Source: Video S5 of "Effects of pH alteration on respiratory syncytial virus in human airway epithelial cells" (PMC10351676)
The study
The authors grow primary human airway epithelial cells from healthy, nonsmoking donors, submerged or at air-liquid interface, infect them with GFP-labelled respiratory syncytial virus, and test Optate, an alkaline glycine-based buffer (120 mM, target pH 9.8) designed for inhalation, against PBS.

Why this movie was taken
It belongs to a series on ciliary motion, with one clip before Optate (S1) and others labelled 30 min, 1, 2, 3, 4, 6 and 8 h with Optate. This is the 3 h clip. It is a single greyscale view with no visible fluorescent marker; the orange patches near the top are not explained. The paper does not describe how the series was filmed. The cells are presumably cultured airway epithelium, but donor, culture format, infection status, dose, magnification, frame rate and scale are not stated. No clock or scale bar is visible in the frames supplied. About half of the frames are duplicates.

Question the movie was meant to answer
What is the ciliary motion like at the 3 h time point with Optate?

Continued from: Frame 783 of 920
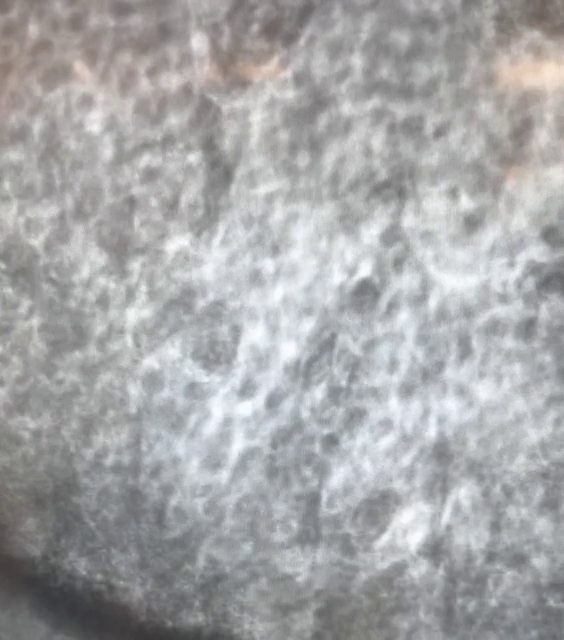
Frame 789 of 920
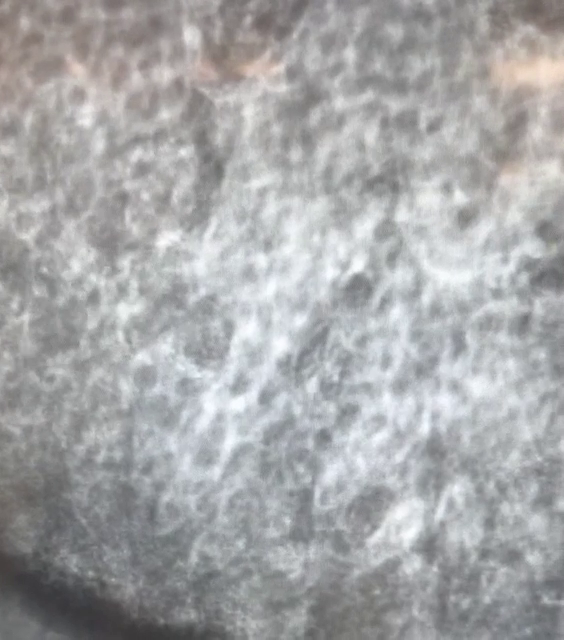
The epithelium did not visibly change over these six frames. The cleft, granular patch, capped spot, ribbed structure and pale arc slide together by nearly the same small amount, as a movement of the whole view would produce, while the cell outlines keep their packing with no gap, detached cell or mucus moving past them.

The ridges that had returned by frame 783 mostly persist at frame 789, softening slightly on the way, and the capped spot keeps its bright cap. Both are therefore probably stable relief of cells or adherent mucus. The granular patch also keeps its coarse grain as it travels, so that grain is probably not a tuft of moving cilia. At the pace of 14 to 15 frames per cycle seen nearby in the rhythmic patch, this interval holds less than half a beat, one swing from trough to peak, so it cannot by itself show a rhythm.

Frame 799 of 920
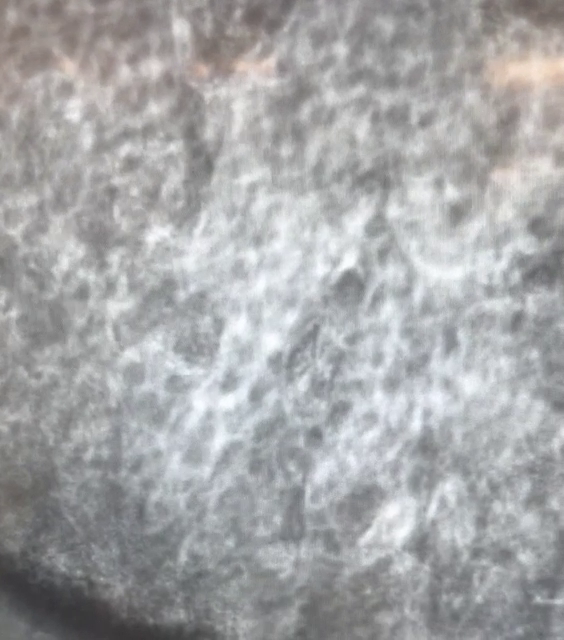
The epithelium did not visibly change its organisation over these ten frames. The cleft, granular patch, capped spot and ribbed structure slide steadily in the same direction by similar amounts, and the cell outlines between them keep their packing. No cell lifts out and no mucus overtakes its neighbours, so this again reads as a movement of the view and not ciliary transport.

Within the ribbed structure, one narrow dark groove stands out more clearly by frames 792 to 796 and remains at frame 799, without swinging. It is probably a crease in adherent mucus or the cell surface coming into better focus; cilia bending beneath it would be expected to move it to and fro. The fine vertical lines around the capped spot are visible at frames 791 and 799 but weaker between them, so this display pattern itself flickers and could pass for ciliary shimmer there. The patch near the dark band, away from those lines, passes one extreme of its rocking near frame 795, as expected if its cilia keep their earlier pace.

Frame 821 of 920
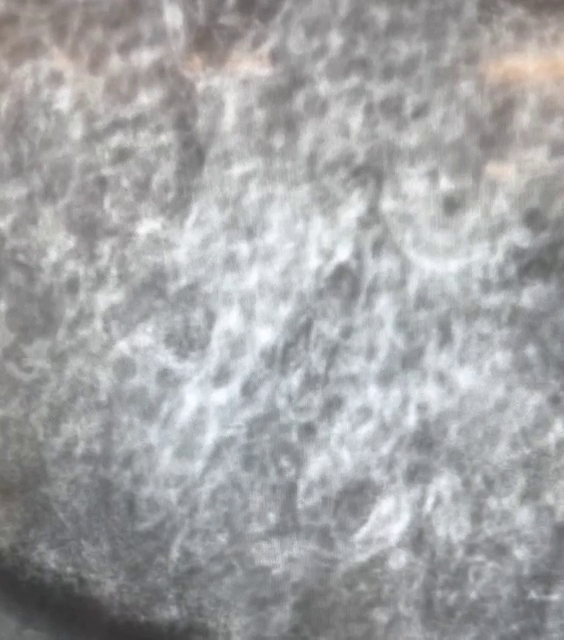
The epithelium stays anchored and close-packed, with no cell detaching and no mucus carried past its neighbours. The cleft, granular patch, capped spot and arc continue the same slow joint drift by roughly similar amounts, so the packing of the cell outlines is preserved.

The ribbed structure's grooves alternate between crisp and soft in place: a narrow dark groove is clear at frames 810 to 814, yet blurred at frames 806 and 821. Cilia rocking a mucus crease could do this, but the groove shows no measurable sideways swing and its softening has no regular interval here. The sharper groove noted at frame 799 was therefore only a passing appearance. The capped spot also becomes paler and less evenly shaded by frame 821, while keeping its place, which fits a domed cell or mucus droplet leaving focus better than emptying or rupture.

The regular motion lies elsewhere: the patch between the cleft and the dark band reaches the same extreme near frames 805 and 817, one full cycle and part of another, so its cilia probably still beat.

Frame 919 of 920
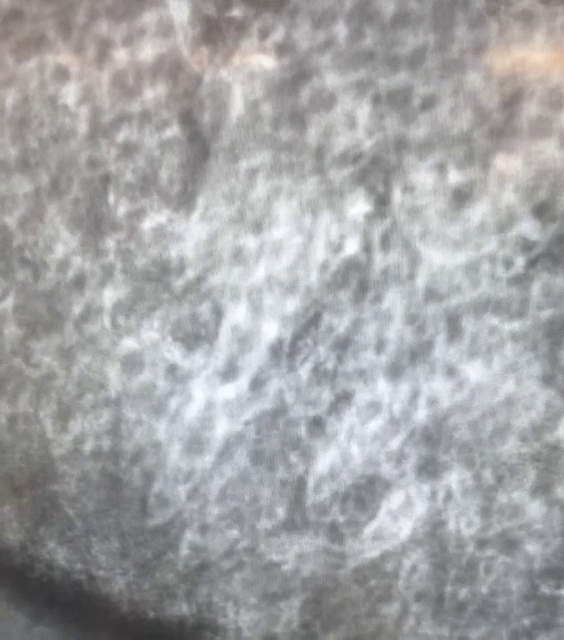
The epithelium ends the clip still anchored, close-packed and probably beating. The patch between the cleft and the dark band, now close to the edge of view, rocks about seven more times at one cycle per 14 frames, somewhat quicker than the 17 to 18 at the start, and a fainter rhythm near 9 to 10 frames per cycle continues around the ring-shaped area.

Surface relief below the pale arc changes over tens of frames instead. A straight pale band emerges there from about frame 854 and persists to frame 919. A bright fleck beside it appears by frame 854, is strongest around frames 870 to 886, then flattens into a faint streak. At the arc's outer end, a small bright ring becomes distinct by about frames 870 to 886, probably the looped relief noted at frame 733. The band could be a mucus strand drawn taut and the fleck a droplet, but neither visibly travels, and the arc and capped spot soften as the ring sharpens, so a focus shift through uneven mucus and cells is likelier.

The clip thus shows local beating without obvious cell shedding or mucus clearance in this field at 3 h with Optate. Local beating and an intact-looking layer do not prove that every cell is healthy.

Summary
The scene is probably a cultured airway epithelium, in which ciliated cells use dynein-driven beating to move mucus made by secretory neighbours. In other airway work, alkalinisation can speed cilia (isolated mouse tracheal cilia, PMC11312401), while stronger pH stress can injure cells.

Here, 3 h into the Optate series, a patch between the cleft and the dark band rocks rhythmically from frame 1 to 919, close to 60 cycles, while neighbouring cells only drift with the view. One cycle takes 17 to 18 frames at first and about 14 at the end. A fainter, faster rhythm, about 10 frames per cycle, recurs around the ring-shaped area. Beating cilia are the likeliest driver of both. The layer stayed continuous, with no cell seen detaching and no mucus seen travelling past its neighbours. Close-packed outlines, probably cell apices, were clear by frames 459 and 773. A small strand, probably tethered mucus or debris, changed posture by frame 156, then was carried toward the edge of view. A patch darkened through frame 353 then dispersed, and a domed spot showed a crisp bright cap around 763 to 773 before paling by 821. Opposite changes elsewhere at the same times favour shifting focus over secretion or swelling. The large displacements were shared across the layer, so they probably reflect movement of the view.

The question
The movie answers the question in part: at 3 h, ciliary motion is present, local and regular. No single cilium is resolved, but the rhythm stays with the same cells as the view slides, appears in two patches at different rates, and is absent from other regions examined in the same way. Fine vertical lines, probably the pattern of a filmed display, do not share these properties. The beats per second are unknown, because no frame rate is given and filming a display could hide or alias fast strokes; at 60 file frames per second the main patch would beat about 3.5 to 4 times a second. The clip taken before Optate also has rhythmic patches, more of them, at about 10 to 14 frames per cycle. The fields differ and comparable recording speed is not established, so this does not show that Optate slowed or reduced beating. Matched fields and a PBS control would be needed.

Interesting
First, beating and clearance come apart: the patch rocks throughout, yet surface material stays in place. Mucus may be tethered, or strokes poorly aligned. I am confident of the rhythm and fairly sure about the absence of visible transport, but not its cause. Tracking fluorescent beads before and after a gentle wash, alongside high-speed imaging, would separate these.

Second, around frames 441 to 459 the patch rocks nearly in step across several cell-like compartments, without a clear travelling wave, and over the whole clip its cycle shortens by roughly a fifth. A shared mucus sheet could couple the cells; the quickening could come from warming, pH or chance. Confidence is moderate for the synchrony and quickening, low for their causes. High-speed imaging after washing off mucus, with temperature held steady, would test this.

Third, the compartments differ in size and darkness, and most of the field shows no rhythm. Those cells could be secretory, covered by mucus, out of focus or ciliated but still. Confidence is low. Staining for MUC5AC and acetylated tubulin, plus a viability dye, would identify them.

